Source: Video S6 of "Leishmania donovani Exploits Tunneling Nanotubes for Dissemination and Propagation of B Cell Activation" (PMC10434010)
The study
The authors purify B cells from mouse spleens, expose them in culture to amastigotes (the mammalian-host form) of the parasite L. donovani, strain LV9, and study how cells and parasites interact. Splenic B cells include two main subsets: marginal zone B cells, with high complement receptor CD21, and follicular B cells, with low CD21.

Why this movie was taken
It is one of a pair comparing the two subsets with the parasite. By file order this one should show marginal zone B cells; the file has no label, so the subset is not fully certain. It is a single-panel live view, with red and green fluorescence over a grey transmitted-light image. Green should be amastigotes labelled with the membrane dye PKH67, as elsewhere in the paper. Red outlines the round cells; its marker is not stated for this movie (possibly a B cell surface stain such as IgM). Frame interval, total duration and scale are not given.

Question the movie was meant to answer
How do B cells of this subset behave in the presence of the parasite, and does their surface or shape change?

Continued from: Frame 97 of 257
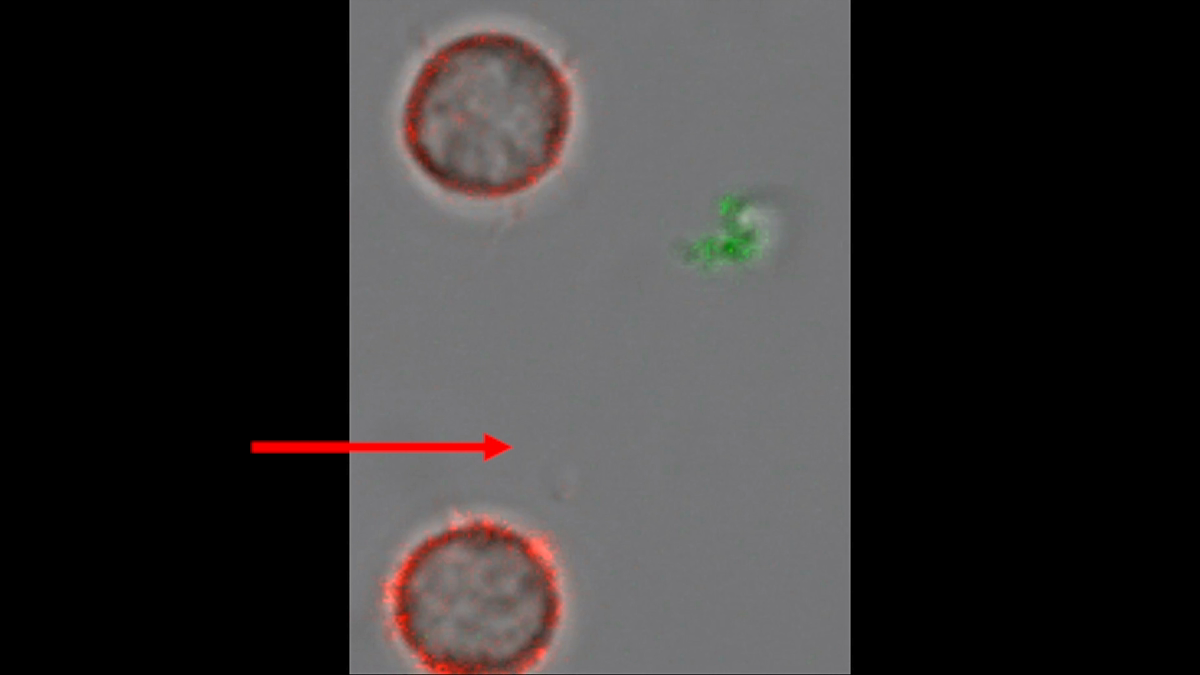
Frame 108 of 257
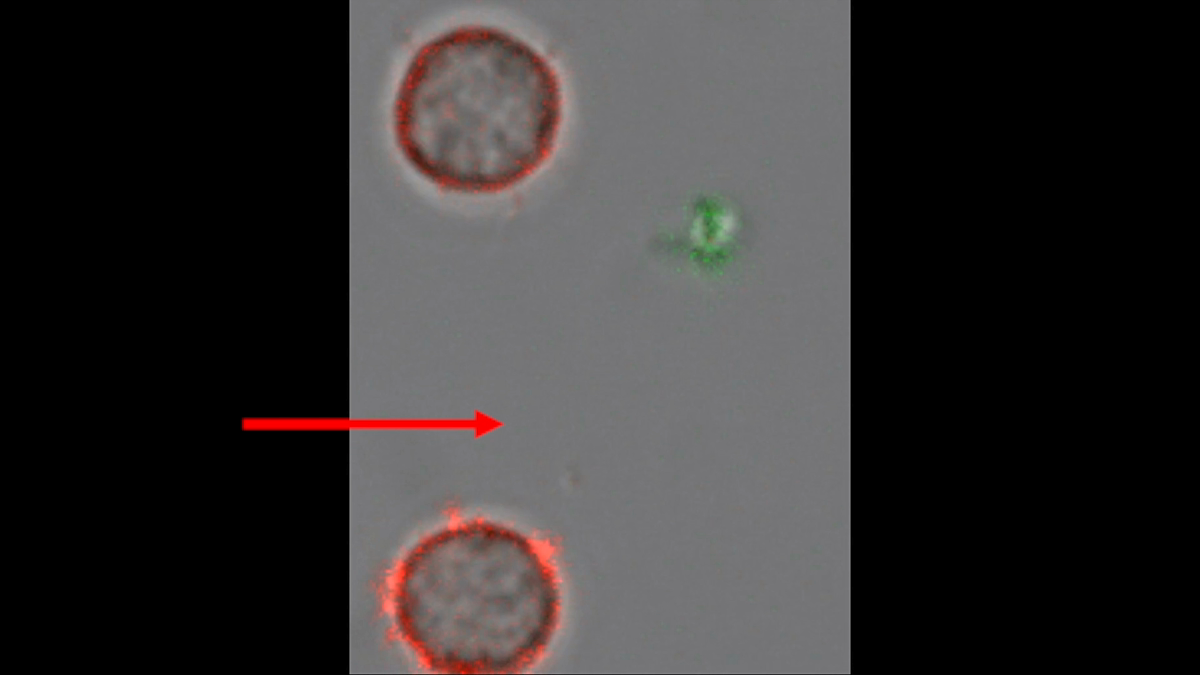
The lower B cell is pushing its surface out at several separate sites, in one displayed step. The small upper tuft lengthens into a narrow marker-rich projection, roughly a tenth of a cell diameter tall, while the parasite-facing shoulder bulges further and the opposite flank grows a broad, ragged fringe. These were already the ruffling sites in the previous note, so outgrowth is probably building at persistent patches, perhaps where cortical actin is locally active. Folded membrane packs more marker into each spot, so the brighter tufts need not mean that the molecule is being recruited. Two of the three sites do not face the parasites, which still argues against a directed response, and no single cap has formed.

The curled piece off the shoulder shrinks to a speck while the cell body stays put, as a thread end turning in depth would.

The amastigote cluster rotates into a compact form with weak, blurred PKH67, again suggesting tilt. It drifts the same way as the round upper B cell, without contact.

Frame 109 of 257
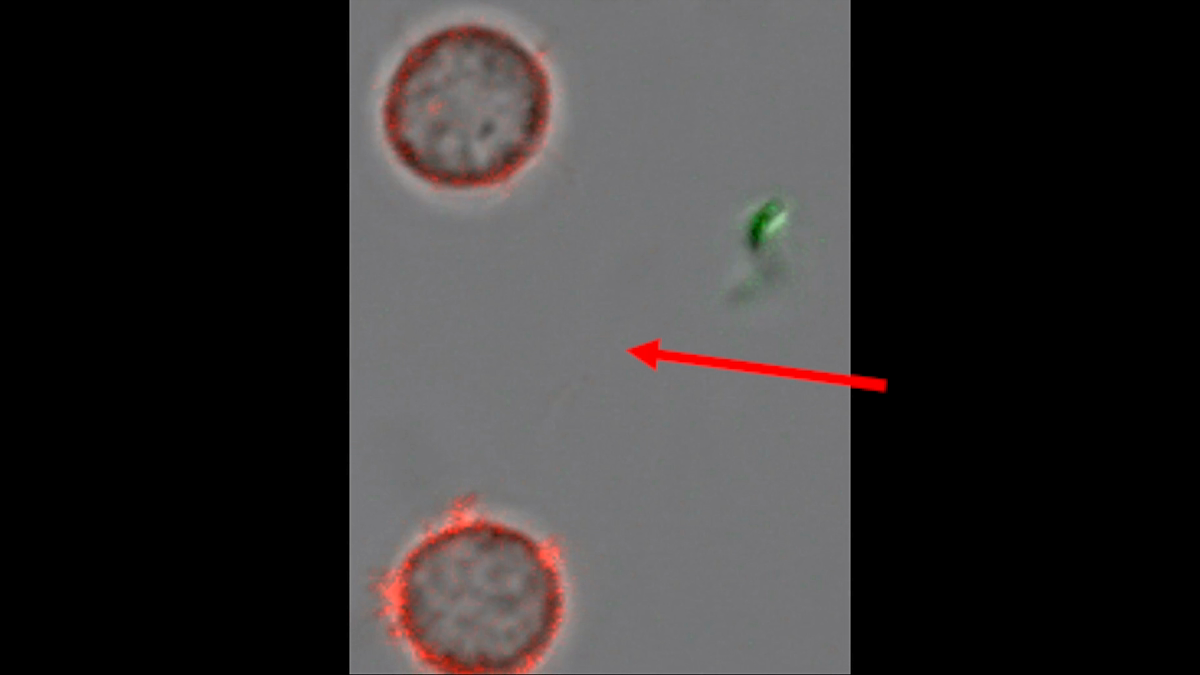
The lower B cell's long process probably still extends far out, because a faint, curved strand with little marker reappears about four fifths of a cell diameter from its parasite-facing side. The authors' new arrow points close by. The nearer speck seen just before is gone, so the thread probably swung through the focal plane rather than growing that far in one displayed step. No continuous link to the cell is visible, and the strand still falls short of the parasites.

On this cell's body, the upper tuft broadens at its base and leans toward the parasite-facing side, while the shoulder bulge thins and the opposite fringe narrows. Ruffling thus continues at the same three sites, without a cap.

The amastigote cluster moves about a third of a cell diameter away as the round upper B cell shifts slightly the opposite way. Shared stage drift cannot explain this; independent Brownian motion or uneven flow could. The cluster also unfolds, with PKH67 sharp in one elongated body and weak in a blurred tail, again suggesting tilt.

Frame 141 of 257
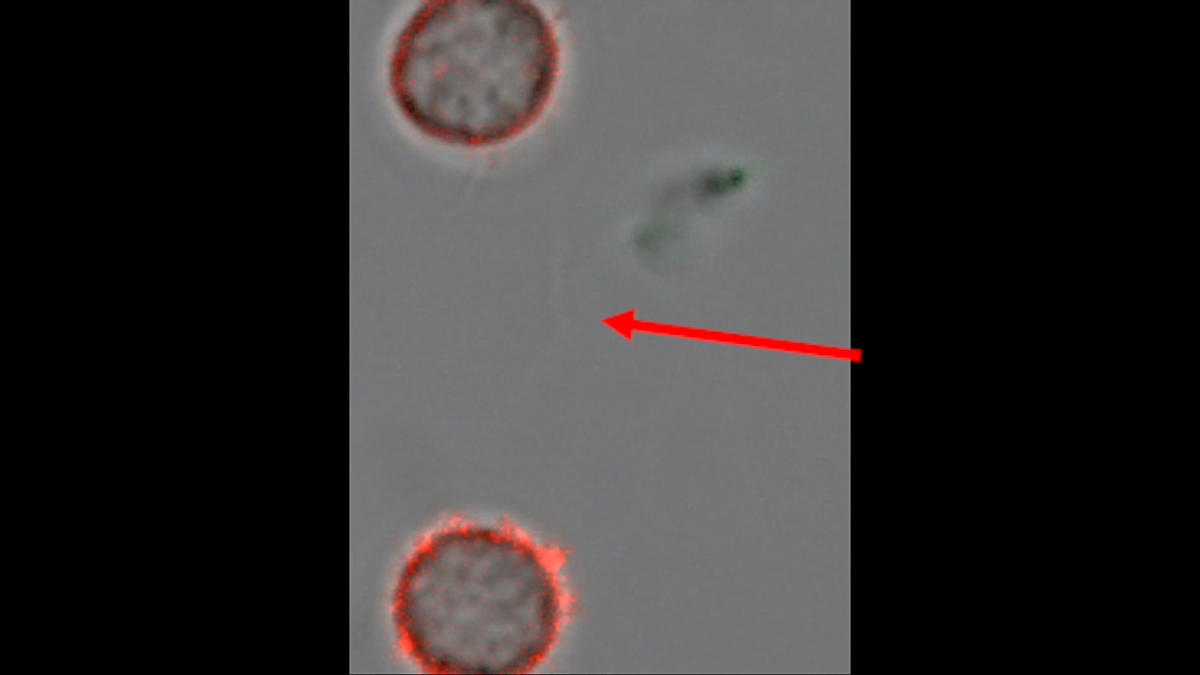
The lower B cell's ruffling shifts toward the parasite-facing side. The upper tuft subsides first, then the opposite fringe flattens, while the shoulder bulge persists and marker-rich membrane thickens below it. This weakens my earlier argument that ruffling ignores the parasites, but one asymmetric phase could still be chance turnover. The rest of the rim stays labelled, so no cap has formed.

A faint thread keeps changing curvature and plane, shown as a speck, then a long arc, then an almost straight strand the authors' arrow follows. Its far part now lies about 1.8 cell diameters from the lower B cell and just under half a diameter from the amastigotes. It is probably the same process, and if so is longer than I estimated, though its base is unclear and it could belong to the upper B cell.

The amastigote cluster opens into a bent chain and drifts closer to the upper B cell, from about 1.3 to 0.9 diameters, still without contact. Its blurring and weaker PKH67 fit defocus rather than damage.

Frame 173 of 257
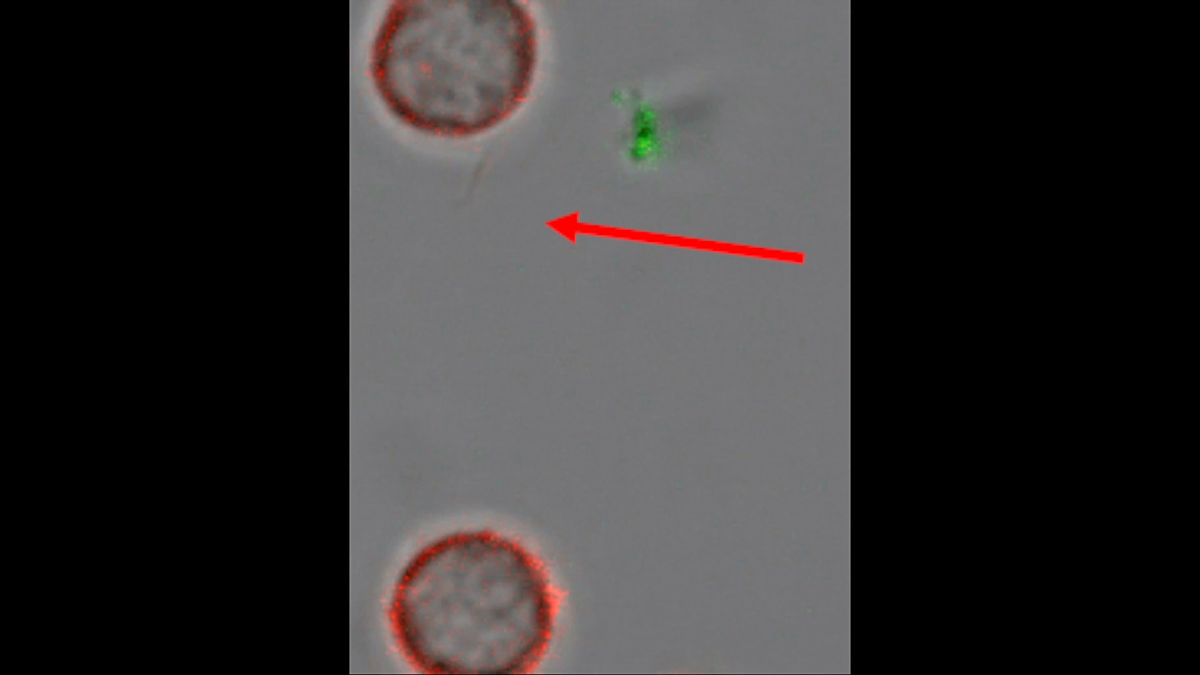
The upper B cell now looks like the probable owner of the long strand that the authors' arrow follows. In two successive images its marker-positive underside thread continues downward as a faint arc and seems to join the strand, which then bends toward the side where the parasites lie. The joining stretch is at the limit of visibility, and the strand then leaves focus, so the connection is likely rather than certain. If it is real, the upper cell, which looks quiet, also carries a flexible extension of about one cell diameter, and the strand near the parasites need not have come from the lower cell.

Meanwhile the amastigote cluster approaches the upper B cell stepwise, from about 0.8 of a cell diameter to just under half, still without body contact. PKH67 alternates between its two ends before becoming sharp and strong in the nearer one as the other blurs, so the chain is rocking through focus. No process visibly pulls it, and earlier approaches reversed.

The lower B cell's ruffling dies down on nearly all of its visible rim, leaving a fairly even marker-labelled rim with a small spike on the parasite-facing flank. The asymmetry I noted last time was therefore transient, as expected of reversible cortical actin turnover, and it did not develop into a cap.

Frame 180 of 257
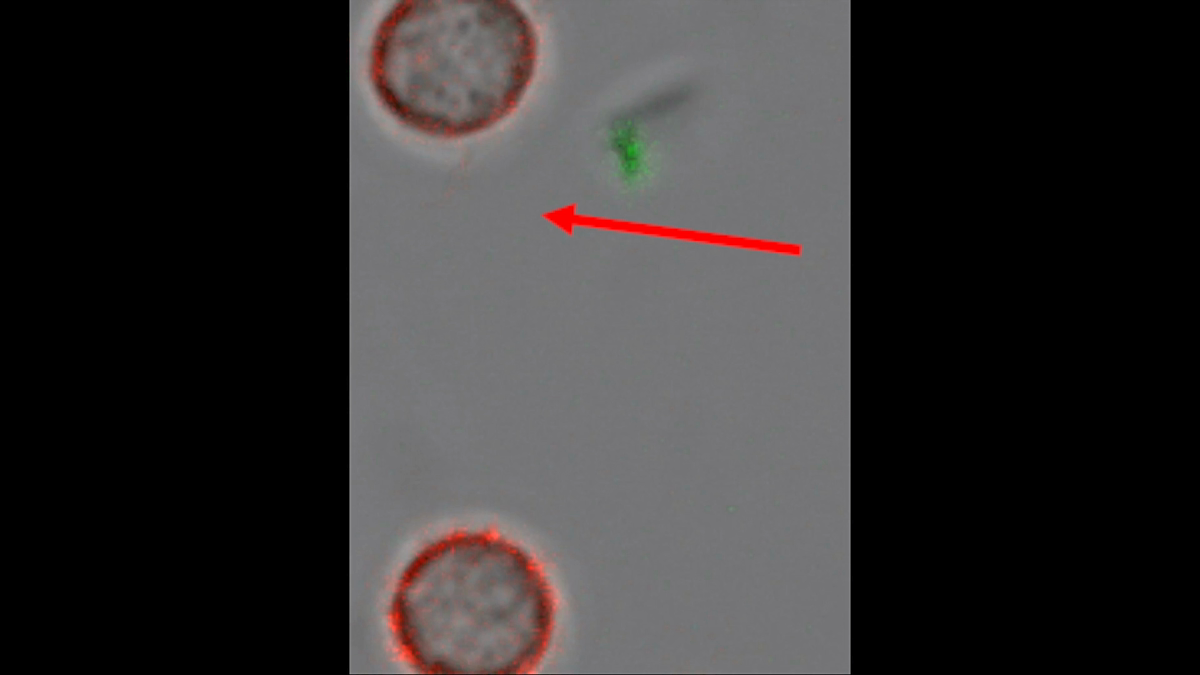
The lower B cell's surface keeps turning over at small scale even though its large ruffles have subsided. In one displayed step, the spike on its flank disappears, a small marker-rich tuft rises on top, roughly toward the distant parasites, and the rim thickens on the opposite lower flank. Sites on both sides change together, so this again looks like undirected cortical actin turnover, and the marker still surrounds the visible rim without a cap.

The amastigote cluster stops approaching the upper B cell, staying about half a cell diameter away. It rotates instead: PKH67 blurs and weakens in one body, while a dark, elongated, almost unlabelled arm comes closer to focus. The parasites are therefore still free, as passive tumbling predicts.

The upper B cell stays round. Its underside thread shifts and fades to faint marker-positive specks, probably through tilting out of focus. No strand is visible at the tip of the authors' arrow, so the long extension that this thread seemed to continue into can no longer be followed.

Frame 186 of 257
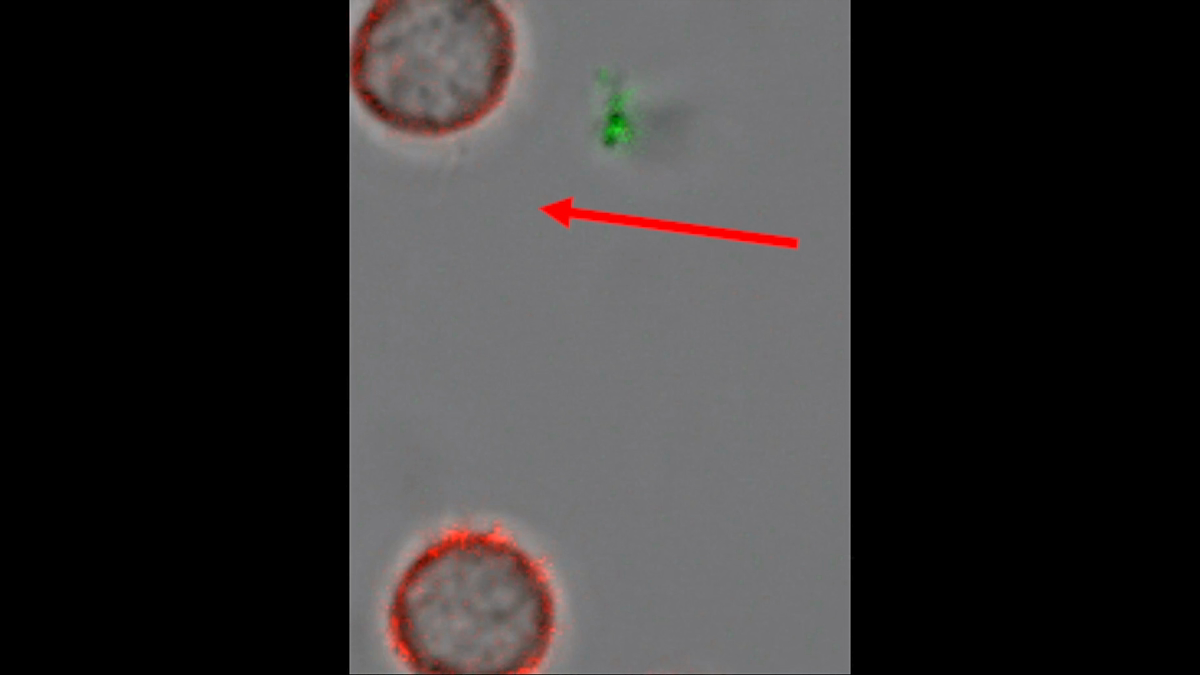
The lower B cell starts ruffling more strongly again. In one displayed step, the small tuft on its top spreads into a ragged, marker-rich fringe with at least two peaks. This side roughly faces the distant parasites, but the opposite lower flank also stays thickly labelled, so renewed cortical actin turnover at a recurrent site is the simpler explanation. The rim remains labelled all round, without a cap.

The upper B cell and the amastigote cluster shift the same way while the lower cell stays put, leaving a gap still a little over half a cell diameter. Stage drift cannot explain this; local flow, with the lower cell perhaps better anchored, could. An unseen tether is possible, but no strand shows between them. The cluster tumbles again: its unlabelled arm blurs, while PKH67 sharpens in one compact body and trails faintly into another part, as tilting would produce. Only a faint piece of the upper cell's underside thread remains in focus.

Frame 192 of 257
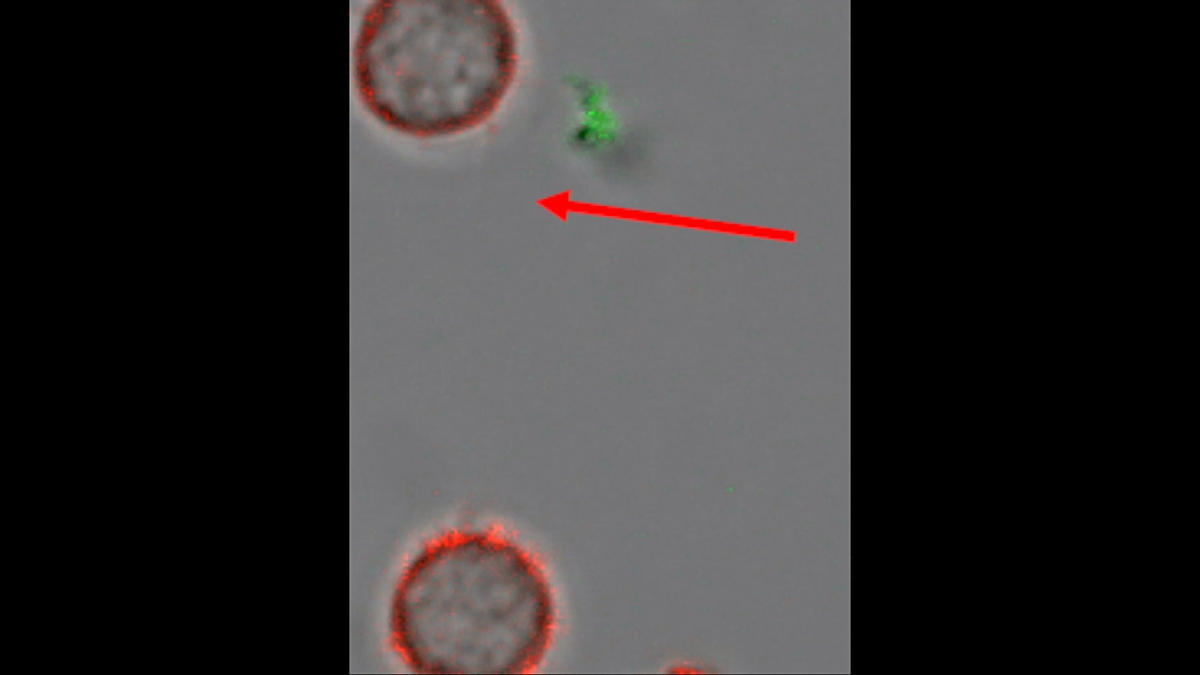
The amastigote cluster makes its closest approach yet to the upper B cell. In one displayed step the gap falls from about half a cell diameter to roughly a third. The cluster turns as it comes, swinging its faint PKH67-positive tail toward the B cell and its blurred, unlabelled arm downward, while PKH67 spreads more evenly over the joined bodies. No process bridges the gap, so drift with tumbling remains the simplest explanation, and earlier approaches reversed.

The upper B cell stays round. Its underside thread is lost from view, while a small marker-positive speck appears beside its lower, parasite-facing rim, perhaps a process rolled into focus.

The lower B cell's renewed ruffling persists and grows slightly: one peak of its top fringe rises into a taller, weakly labelled projection, still without a cap. A marker-rich edge, probably a third B cell, enters nearby while this cell stays put, so the newcomer is moving independently, by drift or crawling.

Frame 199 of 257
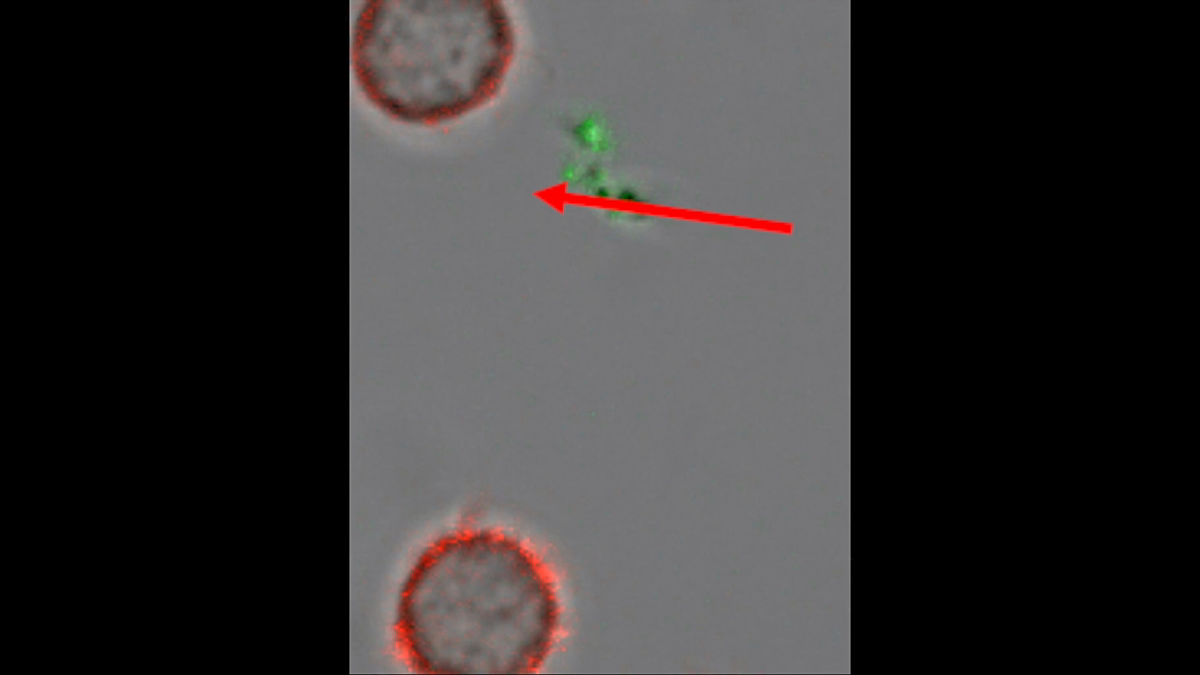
The amastigote cluster comes closest to the upper B cell and then separates again. In the first of two displayed steps a PKH67-positive tip of the chain swings to about a quarter of a cell diameter from the B cell body, and a short marker-positive process on that side of the cell meets the edge of the tip in projection. Whether membrane and parasite truly touch or only overlap in depth cannot be told. In the second step the chain unfolds as both it and the B cell shift, widening the gap to nearly half a diameter with no strand left between them, so any contact did not hold. As it turns, a previously blurred arm tilts sharply into focus, and PKH67 becomes grainy and dim over the joined bodies, then concentrates in the nearer body and shows weakly along the dark arm, so "unlabelled" was probably too strong.

The lower B cell redistributes its ruffles: one top peak flattens, the narrow projection persists, and marker-rich membrane thickens on the parasite-facing shoulder and the opposite lower flank. This two-sided change supports undirected cortical turnover, still without a cap.

The probable third B cell leaves view in the second step, so it was passing by, probably drifting. The upper B cell stays round.

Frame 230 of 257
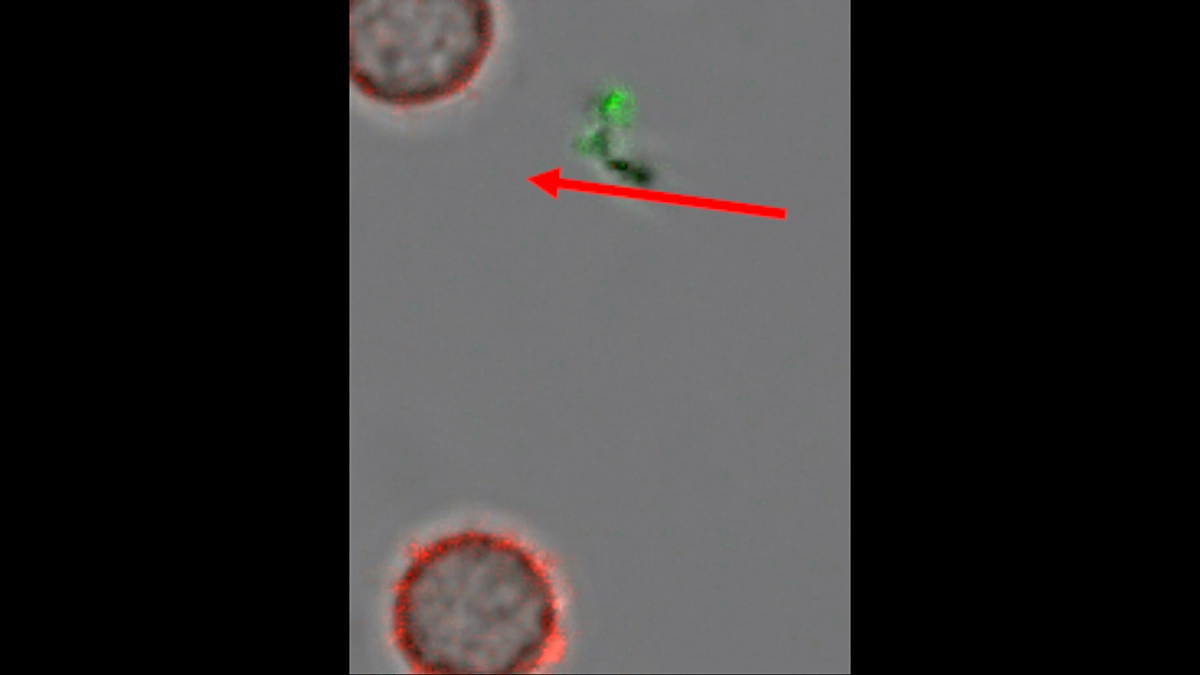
The amastigote cluster slips away from the upper B cell without being caught. One end first swings to about two fifths of a cell diameter from that cell, then the gap widens stepwise to roughly three quarters. During the near pass almost all the PKH67 signal fades as the bodies blur, then it returns strongly in the same end body. Such recovery fits the chain dipping out of the focal plane, not bleaching or dye transfer. The dark arm comes back sharp but carries little PKH67, so it is probably weakly labelled or still off-plane for fluorescence.

The lower B cell moves its ruffling to new places. Its narrow top projection collapses, a spike on the flank turned away from the parasites thickens into a marker-rich bulge, and a smaller tuft rises on the opposite shoulder. The bulge is the strongest local accumulation for some time, but the rim stays labelled, so it is probably folded membrane driven by cortical actin, not a cap.

The upper B cell stays round, and no long strand is visible.

